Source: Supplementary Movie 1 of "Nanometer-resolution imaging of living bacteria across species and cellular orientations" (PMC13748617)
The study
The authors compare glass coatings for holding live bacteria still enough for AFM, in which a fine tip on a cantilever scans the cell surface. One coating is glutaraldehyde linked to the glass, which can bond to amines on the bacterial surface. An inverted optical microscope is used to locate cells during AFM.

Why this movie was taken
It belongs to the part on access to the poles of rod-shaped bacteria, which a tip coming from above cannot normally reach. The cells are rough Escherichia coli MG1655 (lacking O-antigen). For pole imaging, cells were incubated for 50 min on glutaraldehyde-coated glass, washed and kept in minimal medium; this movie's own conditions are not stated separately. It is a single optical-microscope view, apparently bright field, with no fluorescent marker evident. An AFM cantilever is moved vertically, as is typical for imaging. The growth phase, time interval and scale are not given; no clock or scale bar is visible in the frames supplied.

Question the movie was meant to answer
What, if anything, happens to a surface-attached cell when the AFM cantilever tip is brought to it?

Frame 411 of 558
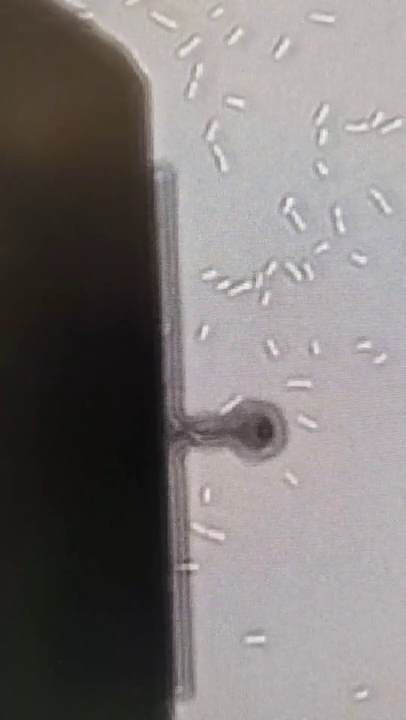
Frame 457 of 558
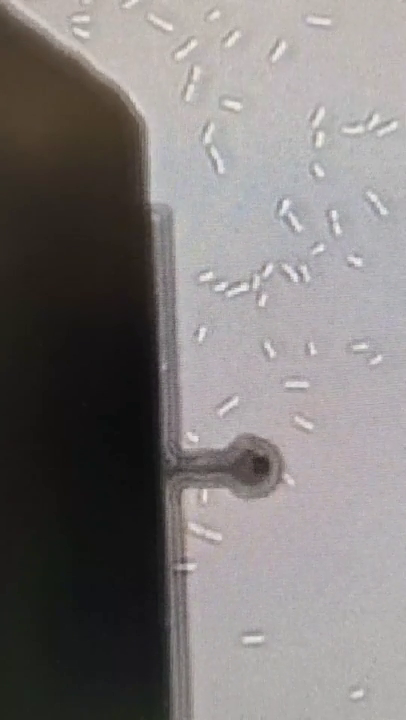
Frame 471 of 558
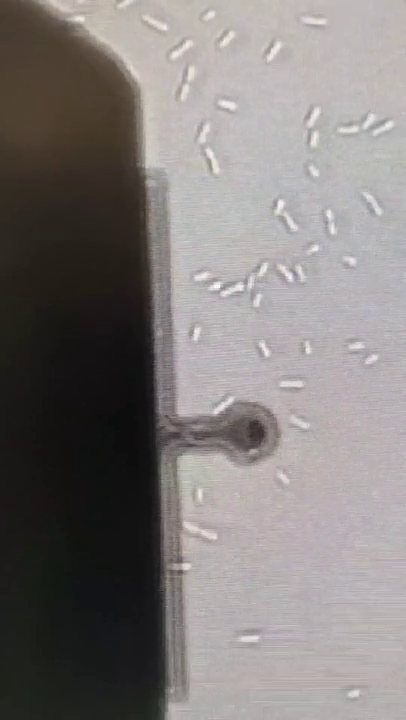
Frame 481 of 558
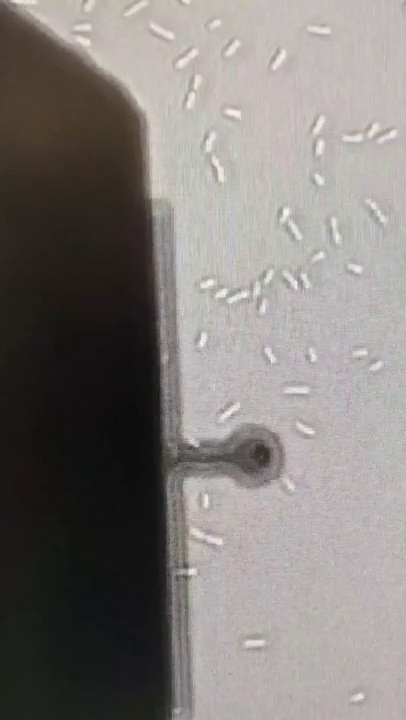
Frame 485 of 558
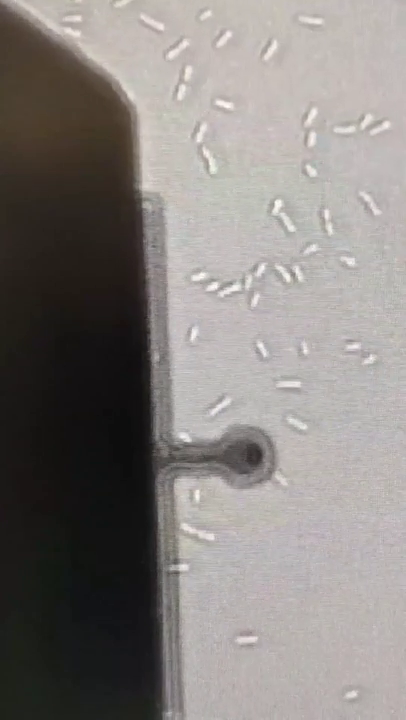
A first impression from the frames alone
The tilted rod appears on one side of its anchor, then on the other, without being carried away. Seen: with the tip near the same end of its travel, an oblique streak lies toward the lever's free end at 414 and 445. By 471-477 a short bar lies nearer the lever's neck. The streak is also seen on the other side of the tip around 429. All positions stay within about half a rod length of the first site. Inference: one pole acts as a hinge, so the free end can fall to different sides while some bonds persist. Its visible length is about half that of a typical flat rod, which suggests a propped, foreshortened cell, although the tip may hide part of it. This matters for pole imaging: a cell can stay attached while the surface under the tip changes from pole to side wall.

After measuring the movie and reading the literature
Knocked-over bacterium shifts sides but stays put
In one filmed case, a bacterium standing on its end is tipped over in steps by a microscope's scanning tip and its visible part later moves from one side to the other, yet it is still found within about half a cell length of where it started; how it is held was not shown.

The hinge idea, which would make this finding interesting, did not pass its test. In 11 late lever turnarounds the rod outlines share a pivot no better than the same positions with random angles (p = 0.12 and 0.15). The decisive views, from the side or without the lever, do not exist in this file.

What is seen is simpler. One upright E. coli cell stands under a scanning AFM lever. I aligned every frame after the splice to about 30 cells fixed to the glass. The lever then sweeps about 40 px each way every 30 frames or so and creeps about 5 px sideways.

In 6 of 6 early turnarounds the cell is a round spot at one place. Between frames 116 and 127, hidden by the tip, it jumps about 6 px. From about 368 it is a dimmer oblique streak. At 442-446 it is centred at x about 268; by 472 a short bar is centred at 261, nearer the lever's neck, and it remains there. This change of side happened once. Two of two flat rods crossed by the same lever shift by only about 1 px, so it is not an optical effect of the lever.

One part of the original note is not a cell movement: around 429 the tip has simply passed to the other side of the cell.

After the first jump the object is within 7.4 px of its first site in 29 of 29 turnarounds, about half a rod length. The detector searched only nearby, so absence elsewhere rests on inspection by eye.

The cause is untested. Late positions lie along one line, which suits a short slide; the streak slopes the other way in 3 of 3 frames at 467-469, which suits rotation, though the tip touches its outline there. The streak is shorter than most neighbours, so tilt is plausible, not shown. A scanned rod can move and wobble from line to line without any bond, as modelled for nanorods, and bacteria on glass can be kept by many reversible tethers.

The paper reports that the tip dislodges this cell and reveals its rod shape. In the parts I read it does not describe the steps, the change of side or the retention. The Fig. 5 image could not be opened.

What is left is a modest practical point from one cell: here 'dislodged' means loosened and re-posed, not lost. Whether a pole image can turn into a side-wall image in this way was not tested.

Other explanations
1. Short slide, or release and re-stick nearby (about 0.45). For: late centroids lie on one line nearly parallel to the lever arm (spread 2.9 px along, 0.6 px across); rod slope is similar at 412-446 and after 472; the change is hidden by the tip. Against: opposite slope in 3 of 3 frames 467-469, so some rotation is likely, unless the tip edge shapes that outline.

2. Lever edge or refraction (about 0.03). Against: 2 of 2 flat rods under the lever shift only about 1 px, and the cell before the jump stays put under the same lever. It fully explains the apparent swap near 429.

3. Cell stuck to the tip and carried (about 0.03). Against: the lever moves 40 px and the object does not follow.

4. Partial hiding makes the streak short (about 0.3 as a contributor). For: a control rod shortens when partly covered. Against: at 412-416 and 442-446 the dark tip is clear of the streak.

5. Camera shake or splice (about 0.01). Against: residual 0.3-0.5 px; the only splice is frames 18-31.

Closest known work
PMC13748617 (source; opened in parts), the nearest: same cell and event, reported as dislodging that reveals the rod. Left as new: the stepwise course, one change of side, and staying near the site, for one cell.
PMC5491521 (opened at passages): bacteria on glass stay through many reversible tethers that detach and re-attach. Same general idea; differs in using cocci in the passages read, nanometre Brownian motion, no tip or toppling.
PMC3045926 (opened at passages): model of AFM pushing, in which a rigid nanorod moves and wobbles from one scan line to the next and stops when contact ends. Same mechanics and a ready explanation without any bond; differs in being non-living particles lying flat.
PMC7138128 (opened at passages): coatings for live E. coli AFM, cites detachment in other work; nothing on upright or pivoting cells in those passages.

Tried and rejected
Lever motion as the whole cause: rejected after registration, accepted for the swap near 429. Refraction by the lever: about 1 px in controls, too small. A first under-lever control used wrong coordinates and gave meaningless values; redone. Fixed hinge: fit not better than random angles (p = 0.12 and 0.15), and the first site lies 1.5-6.2 px from the 11 late segments. Straight slide: centroids fit a line well, but this does not exclude a flip. My earlier claim of opposite slope at 457-460 is withdrawn as unreliable (2 of 4 frames). Nine literature searches returned no report of an upright bacterium pivoting under an AFM tip other than the source; the search covers titles and abstracts of open papers only.

